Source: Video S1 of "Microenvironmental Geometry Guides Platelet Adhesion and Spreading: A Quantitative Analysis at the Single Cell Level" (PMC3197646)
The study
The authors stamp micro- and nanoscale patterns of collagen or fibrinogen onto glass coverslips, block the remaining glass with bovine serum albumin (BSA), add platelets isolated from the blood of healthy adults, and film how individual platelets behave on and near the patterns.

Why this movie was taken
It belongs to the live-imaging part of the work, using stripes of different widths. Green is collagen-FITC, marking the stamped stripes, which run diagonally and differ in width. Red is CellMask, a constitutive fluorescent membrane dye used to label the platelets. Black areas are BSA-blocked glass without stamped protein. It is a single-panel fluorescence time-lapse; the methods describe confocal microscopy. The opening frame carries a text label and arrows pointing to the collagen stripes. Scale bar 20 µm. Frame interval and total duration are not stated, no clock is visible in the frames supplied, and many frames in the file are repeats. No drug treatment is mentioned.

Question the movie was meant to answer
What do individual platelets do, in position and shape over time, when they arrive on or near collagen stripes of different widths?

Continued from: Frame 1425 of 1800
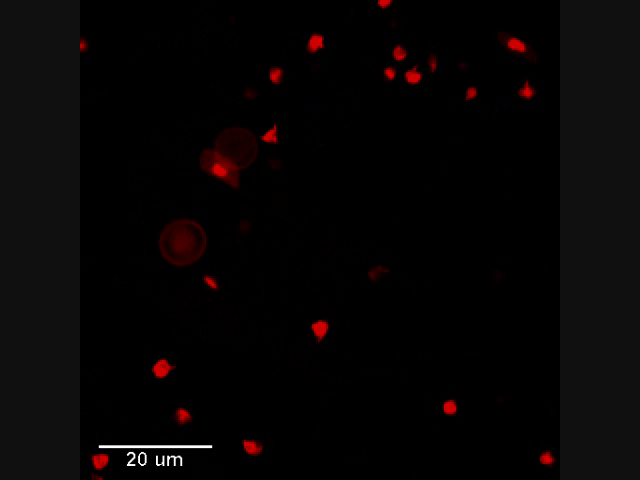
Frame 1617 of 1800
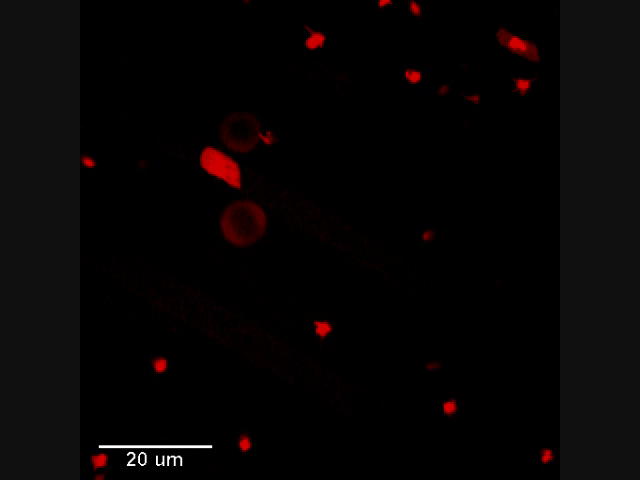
The system is settling into two spread platelets and many compact ones. The main cell keeps its 10 µm outline, and its sheet brightens evenly as the collagen-like bands return, so focus has moved back to the glass without renewed spreading. The larger upper-right platelet now shows a clear sheet about 8 to 9 µm long and 3 µm wide, parallel to the bands, so my 6 µm figure no longer holds. A second elongated cell supports spreading guided by collagen, though its stripe remains unseen.

The triangular platelet fails to consolidate. It is still bright and triangular when focus first returns to the glass, then shrinks within about half a minute to a dim, hooked remnant and stays so at the same focus. Most of its body has therefore retracted or lifted away, as expected if its contacts on the glass are too few. It lies against a ring-shaped cell that shifts only about 3 µm while the other drifts 11 µm; a tether is possible.

The lower-centre platelet becomes spikier without spreading, and another near the top extends a filopodium late. The discs gathered at upper right disperse, and another passes the spread cell's tail, so aggregation remains absent.

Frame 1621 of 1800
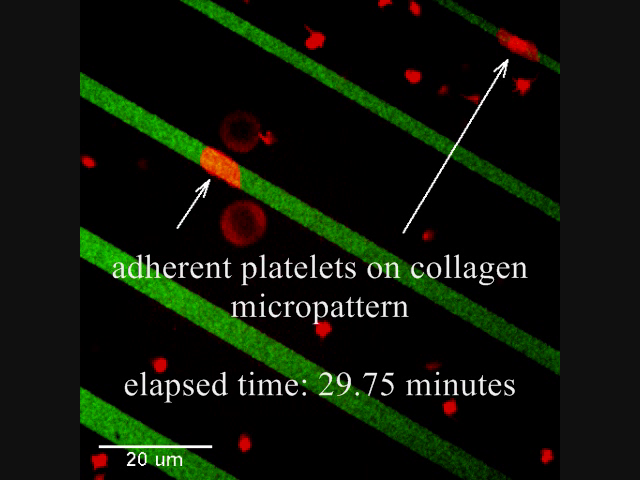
No cell has visibly moved or reshaped; the restored collagen-FITC signal now shows that the two spread platelets are the two on collagen. The main cell, about 4 µm wide, occupies the full width of its roughly 3.5 µm stripe, and its long edges follow the ligand border to within about half a micrometre, so the faint bands were the stripes. This strongly supports adhesions, probably through α2β1 and GPVI, setting the limit of the lamella.

The upper-right platelet lies along a stripe only about 1.5 µm wide. Its body is about 3 µm across at its widest, so roughly a third of it overhangs blocked glass: narrow collagen can orient spreading without strictly containing it.

The compact and spiky platelets, including the lower-centre cell, lie over BSA-blocked glass. The triangular cell does too, ruling out the unseen stripe I suggested for it. Filopodia can therefore form there without full spreading, perhaps through soluble agonists or weak contacts.

With the stripes located, the path of both spread cells can be read back. The faint bands and the other held cells drifted together by about 2.5 µm; allowing for that, the main cell first sat astride one edge of its stripe and the upper-right cell just beside its own, and each moved about 2 µm onto the collagen as it began to spread.

The caption gives 29.75 minutes; with evenly played images about 5 seconds apart, the main cell took roughly 20 minutes to reach its final outline.

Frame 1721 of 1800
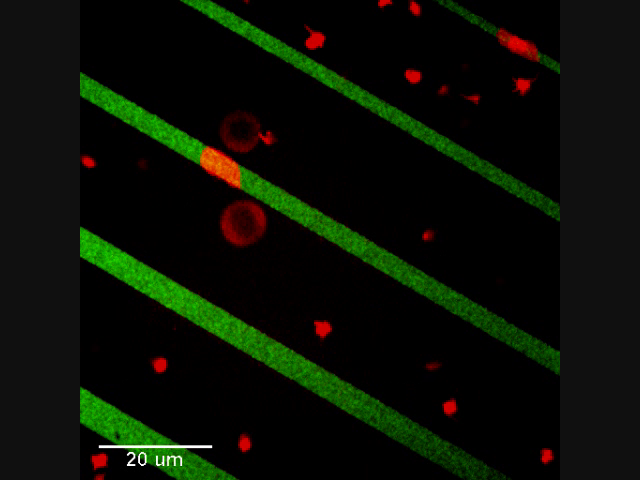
The platelets do not visibly change: every cell keeps its position and outline, and even the ring-shaped cells, probably red cells, stay still. Only the caption and arrows go, so this is almost certainly the held final image and not evidence of arrest.

The uncovered view supports the contrast between activation and spreading. The lower-centre platelet remains about 3 µm wide with short spikes, its body roughly 4.5 µm from the nearest collagen edge, and no visible process reaches it. A compact platelet near the top lies closer, only about 1.5 µm from a stripe, and has not spread either, so being near ligand is not enough. Both probably lack the ligand contact needed to stabilise a lamella, whereas the two spread platelets have that contact.

Most of the collagen, including the wider stripes, is still unoccupied, so space on the ligand is not limiting. Infrequent productive encounters or low platelet reactivity probably are. With only two spread cells and no wash, this movie cannot establish how stripe width affects capture or how firmly the compact cells are held.

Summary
Platelets reach the surface as small discs, some become tethered and activated, and they spread lastingly only where adhesions find ligand. The caption's 29.75 minutes is spread evenly over 357 images, about 5 seconds apart. Early on (frames 93–381) most platelets tumbled by diffusion and few were held. Two of the earliest held cells became the spread ones, and both began at the border: the main cell sat astride one edge of its stripe, the upper-right one just off a narrow stripe. The main cell, first lobed and then rounded, sent lasting filopodia across the collagen (frames 261–309), became star-shaped by about 6–7.5 minutes (frames 415–477) and moved about 2 µm onto the stripe as its sheet filled in by about 12 minutes (frame 693). It reached its final 10 µm outline by about 20 minutes (frame 1125), its area having grown from about 7 to 30 µm². Probably α2β1 and GPVI drove actin protrusion, with the ligand border limiting the lamella. The upper-right cell rocked on a tether beside its stripe until about 9 minutes (frame 556), shifted onto it by about 15 minutes (frame 865) and later spread to 8–9 µm. Other held platelets formed spikes but stayed near 3–4 µm, and some let go. Later dimming of the main cell's sheet was focus change, not retraction. Lasting aggregation was not seen.

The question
Partly answered. The two clearly spread platelets are both on collagen (frames 1621 and 1721). Each was first held at or beside the edge of its stripe and moved onto it, rather than landing in place. One then filled its roughly 3.5 µm stripe and took the stripe's edges as its own; the other elongated along a stripe about 1.5 µm wide and overhung it. The first changed from lobed to star-shaped, leaf-shaped and finally parallelogram (frames 173, 477, 693, 1125), its centre moving about 2 µm across the stripe and less than 3 µm along it. Platelets over BSA-blocked glass stayed compact or spiky (frames 1233, 1721), and others diffused away. With two spread cells, collagen visible during the run only as faint bands, and no wash, the movie cannot establish how width affects capture or spreading.

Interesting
1. Both spread platelets crossed from the border onto collagen, from opposite sides of their stripes, while other held cells followed the common stage drift of about 2.5 µm. Another film in this series shows a platelet straddling glass and fibrinogen shift onto the protein before spreading, and platelets elsewhere move toward denser fibrinogen using Arp2/3-dependent lamellipodia (PMC7666582). The movement is fairly certain; pulling by anchored filopodia is a guess. The main cell's several minutes of probing exceed the 2–3 minute filopodia-to-lamellipodia delay reported on collagen IV (PMC7281675), perhaps because it first had to reach enough ligand. Test by imaging both channels throughout, with myosin or Arp2/3 inhibited.

2. Platelets attach to BSA-blocked glass, but reversibly. Several held place for many minutes, with spikes but no sheet. One was lost after over twelve minutes (near frame 745), another probably after about fifteen (near frame 1410), and the triangular cell collapsed to a remnant (near frame 1500); neither stripe-bound cell let go. Soluble agonists plus weak adhesion are one explanation. Test with apyrase, αIIbβ3 blockade and a wash, imaging contact by interference reflection or TIRF.

3. The narrow stripe oriented a platelet without strictly containing it: about a third of that cell lay beyond the collagen, while the cell on the 3.5 µm stripe exceeded it by only about half a micrometre. Adhesions may support a short overhang, or released or adsorbed protein may extend the usable surface. Confidence is low, with one cell per width and limited resolution. Test by measuring overhang against stripe width, with vinculin and fibrinogen staining.

